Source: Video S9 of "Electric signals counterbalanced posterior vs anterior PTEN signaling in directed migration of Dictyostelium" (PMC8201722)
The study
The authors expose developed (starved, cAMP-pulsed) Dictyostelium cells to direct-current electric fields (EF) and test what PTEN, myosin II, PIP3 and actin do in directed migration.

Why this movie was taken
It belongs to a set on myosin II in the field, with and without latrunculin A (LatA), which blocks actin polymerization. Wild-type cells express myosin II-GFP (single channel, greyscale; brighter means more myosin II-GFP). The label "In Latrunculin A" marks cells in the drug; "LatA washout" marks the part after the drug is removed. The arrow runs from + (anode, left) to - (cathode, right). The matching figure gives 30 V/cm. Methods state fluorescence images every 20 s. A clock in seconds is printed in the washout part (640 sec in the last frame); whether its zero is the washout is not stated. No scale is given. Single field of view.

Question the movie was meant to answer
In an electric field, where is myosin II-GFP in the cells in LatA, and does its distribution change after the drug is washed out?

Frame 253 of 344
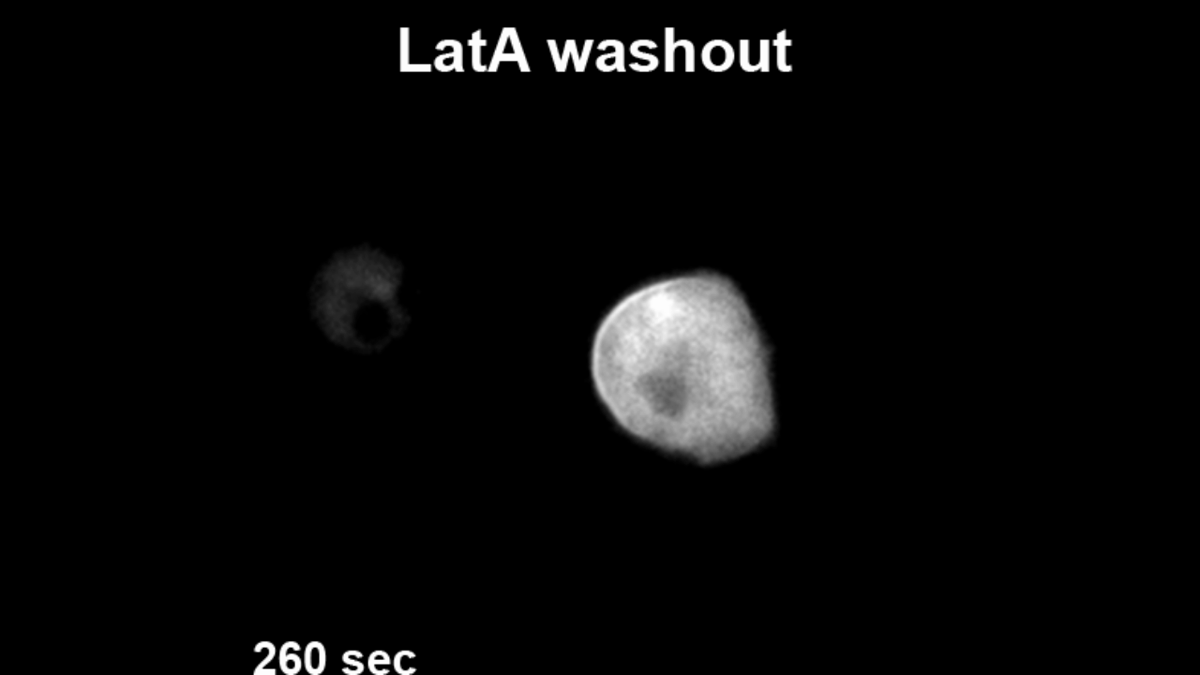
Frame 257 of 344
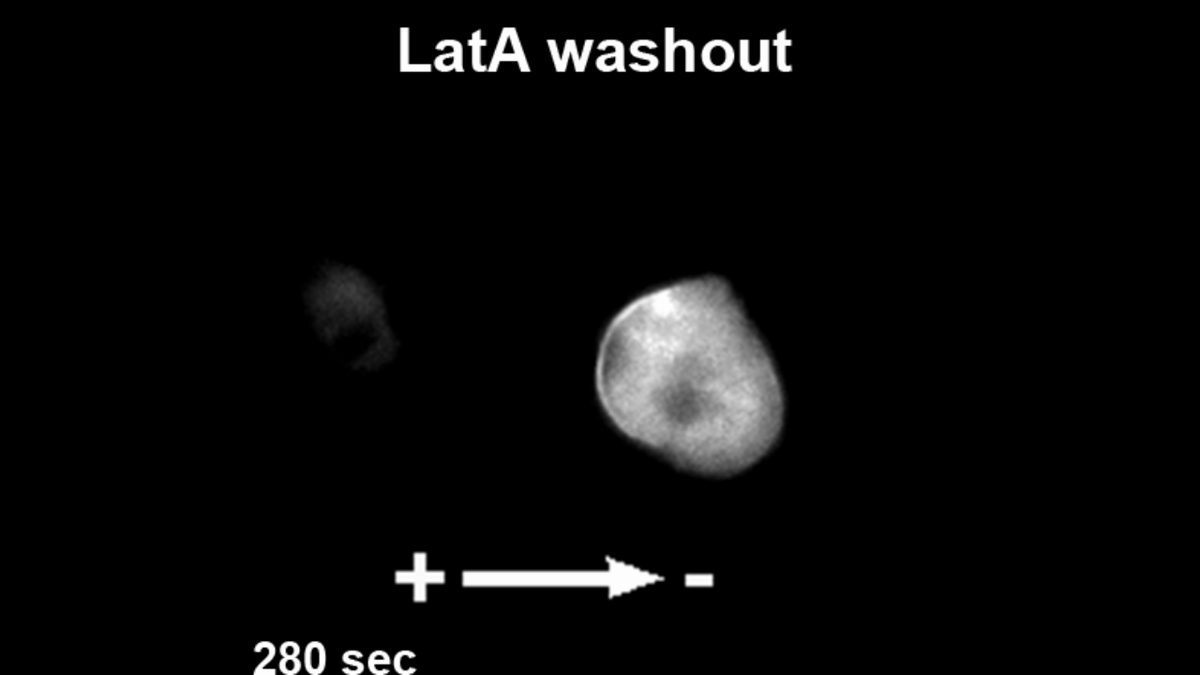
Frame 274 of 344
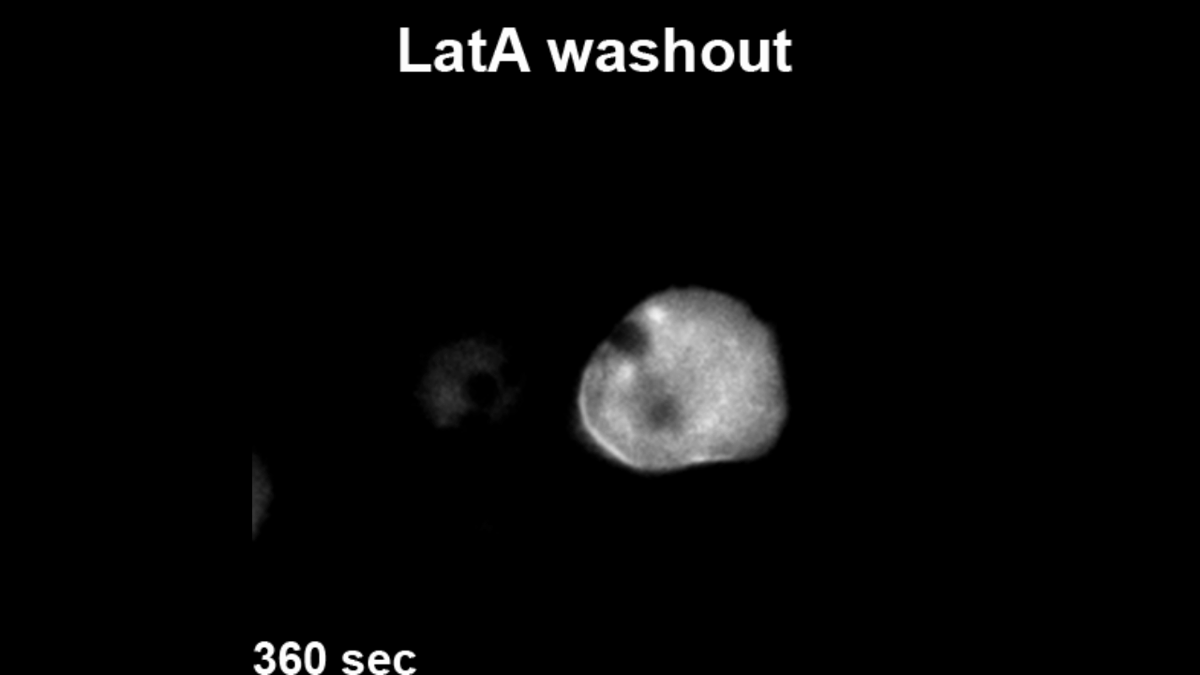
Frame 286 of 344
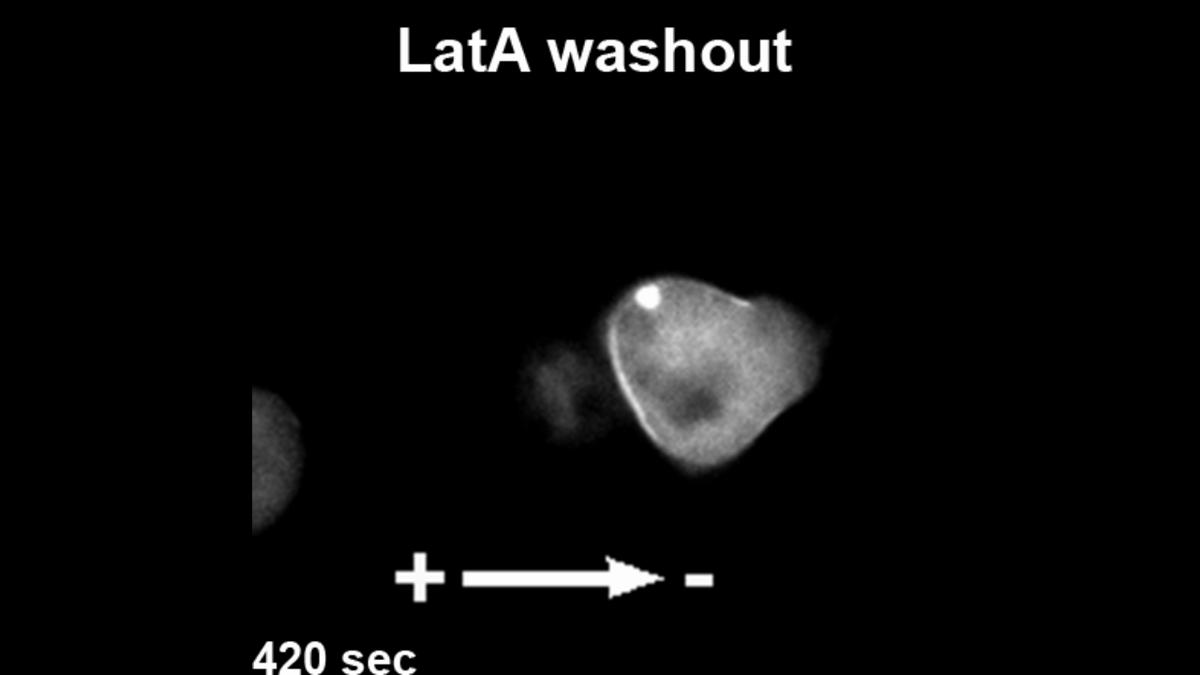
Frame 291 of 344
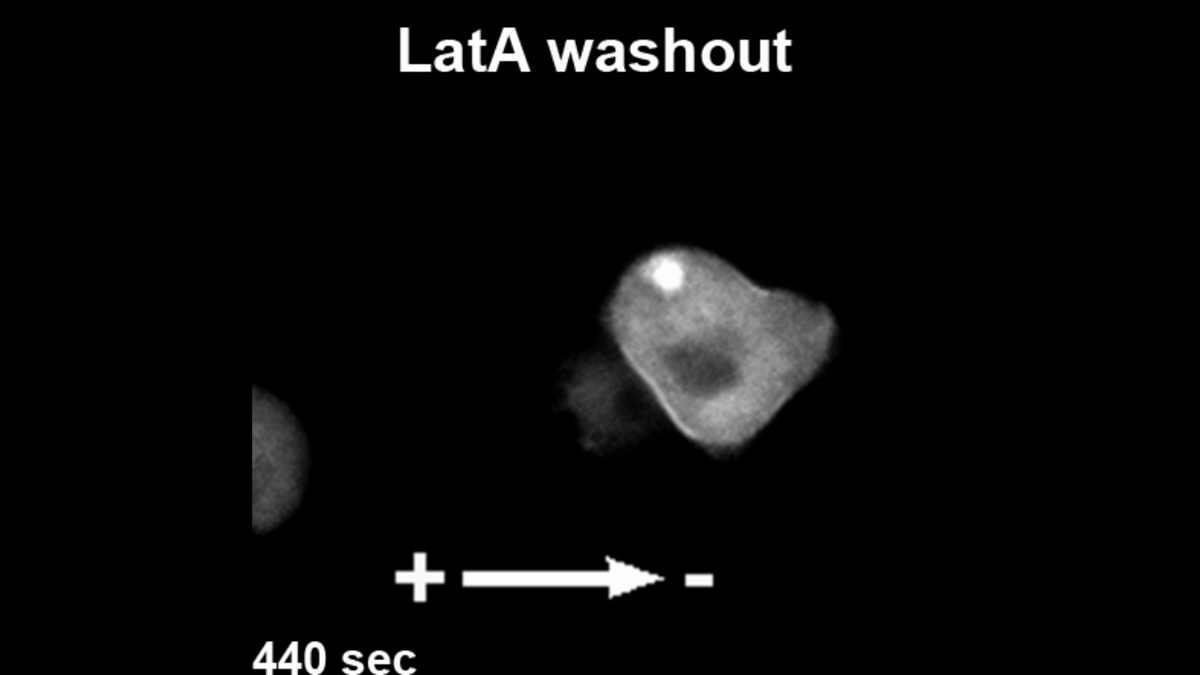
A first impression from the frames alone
The faint cell approaches, touches and then follows the large cell, suggesting a cue besides the field. Seen: the faint cell covers several of its own diameters cathodeward between 280 and 460 s, reaching the large cell's rear around 420-440 s. It then slows along the field and moves sideways; by 620 s it is almost directly behind the large cell's tail. The large cell makes little net advance until after this encounter and then travels steadily. Known: developed, cAMP-pulsed Dictyostelium can relay cAMP and follow one another head to tail. Inference: chemotactic following, contact-induced repolarization, or both may add to electrotaxis. Coincidence along the shared cathodeward axis is a serious alternative.

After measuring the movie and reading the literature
Small amoeba meets larger one; following unproven
After a drug that freezes amoebae is washed out, one dim cell crawls along the electric field, bumps into a bigger cell and later moves sideways towards its tail, but it then drops behind, and nothing shows that the contact set the bigger cell moving.

The tests that would decide this (isolated against paired cells after washout, no-field pairs, perfusion or a cAMP reporter) cannot be run from these movies. Everything below rests on one pair in one field.

Starved Dictyostelium cells both relay cAMP and migrate to the cathode, so a cell trailing another in a field may be following the field, the neighbour, or both.

The approach is real. Between 280 and 460 s the faint cell moves 290 px cathodeward, about three of its diameters, touching the large cell at 400 s. But field and neighbour lie almost in line then (headings 9-12 degrees off the axis, bearings 1-4 degrees at 340-380 s), so this leg says little.

The following is weaker than described. At 460-520 s the faint cell lies at the flank of the large cell, which swings aside. From 540 to 600 s it turns across the field towards the tail. Yet from 580 s it makes no cathodeward progress and the gap grows to 126 px by 640 s, when it is a dim sliver with rough positions.

Sideways steering is the best evidence for a neighbour cue: 16 of 19 lateral steps go towards the large cell, 7 of 7 before contact, 2 of 5 during it and 7 of 7 after. In three other pairs the counts are 11/24, 10/20 and 5/19. So one pair of four shows it. The shuffled p of 0.010 is too generous, because the path is essentially one downward and one upward run. The sideways shift, 1.5 diameters in 100 s, also exceeds the 0.1-0.8 of five control cells.

The large cell does advance mainly after the encounter: its rear moves 0.4 px per 20 s before contact, 8.8 during it and 28.4 at 500-600 s. But steady advance lags contact by about 100 s and comes with a rise in rear myosin from 1.04 to 1.90 times cytosol; a rear myosin edge existed at 240 s. In S6 a leader advances from 240 s with its follower never nearer than 91 px, and contact at 720-760 s gives no acceleration. So contact was not required in the one testable case; delayed recovery after latrunculin could suffice, by inference.

Between 240 and 260 s the faint cell jumps about 200 px and the image changes, so only its track from 260 s is safe.

The paper shows this pair in Fig. 3i,j without comment; caffeine and perfusion controls are not stated for this movie. Tail following without a field is well known. My reading: independent electrotaxis plus a chance collision, with a neighbour-directed turn possible but unproven.

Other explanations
1. A local attractive cue (cAMP from the large cell's rear, or contact following): about 30%.
For: 16/19 lateral steps towards it and the late cross-field turn; cells were cAMP-pulsed for 5 h, and caffeine and perfusion are given only as controls in the electrotaxis assay, not for fluorescence imaging.
Against: two runs of one path; 0 of 3 other pairs; first step at 280 s points away overall (cosine to bearing -0.36); stall and widening gap from 580 s. Needed and not possible here: cAMP reporter, perfusion, aca-null cells, no-field pairs.
2. Contact-induced repolarization of the large cell: about 10%.
For: contact at 400 s precedes the swing and the advance (1 event).
Against: ~100 s lag, polarity beforehand, S6 leader advances without contact. Needed and not possible here: onset times of isolated cells after washout.
3. Passive sliding or trailing of a loosely attached or out-of-focus cell, as a contributor: about 40%.
For: flank position at the gap floor, dimming and thinning.
Against: it crosses 290 px largely before contact.
4. Drift, edit or tracking swap: about 60% for the 240-260 s jump; does not explain 280-620 s, where the cells move in different directions.
Percentages overlap because causes can act together.

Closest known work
Nearest, opened: PMC7213982 (passages), contact following locomotion in a Dictyostelium mutant lacking chemotaxis, and noted in wild-type streams. Same: one cell trailing another after contact. Differs: no field or LatA, many pairs, contacts over 300 s, TgrB1 tested. Left as new: only the setting (a field, after LatA washout), in one pair.
PMC5445419 (passages): rear adenylyl cyclase A attracts neighbours in streams. Same: proposed cue. Differs: chemotaxis, no field.
PMC6679393 (passages): cells lacking G-beta or G-alpha-2 keep field-induced directedness, so cAMP chemotaxis is not needed for electrotaxis. No pair analysis seen in those passages.
PMC3199247 (passages): recovery from latrunculin passes through repeated symmetry breaking before motility returns; fits a delayed onset without a neighbour. No field.
PMC7500600 (passages): electrotaxis of developed and vegetative cells; suggests a secreted factor (CMF) is needed for sensing.
PMC12044391 (abstract only): field changes cell-cell interactions in corneal cells.
No pairwise following study in Dictyostelium electrotaxis appeared in checks.

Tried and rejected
- Joining the faint track across 240-260 s: rejected.
- Uniform stage drift: rejected, opposite y motion at 380-500 s.
- First segmentations clipped the large cell or caught the arrow; replaced by a check. First S6 tracking swapped objects; replaced by a check. S6 large-cell front at 560-660 s merges with another cell, not used.
- Second static position and left-edge cell: zero or edge-clipped, uninformative.
- Shuffled-order p = 0.010: not taken at face value, it ignores persistence, and the segment was chosen after seeing it.
- Contact as trigger: not supported by S6.

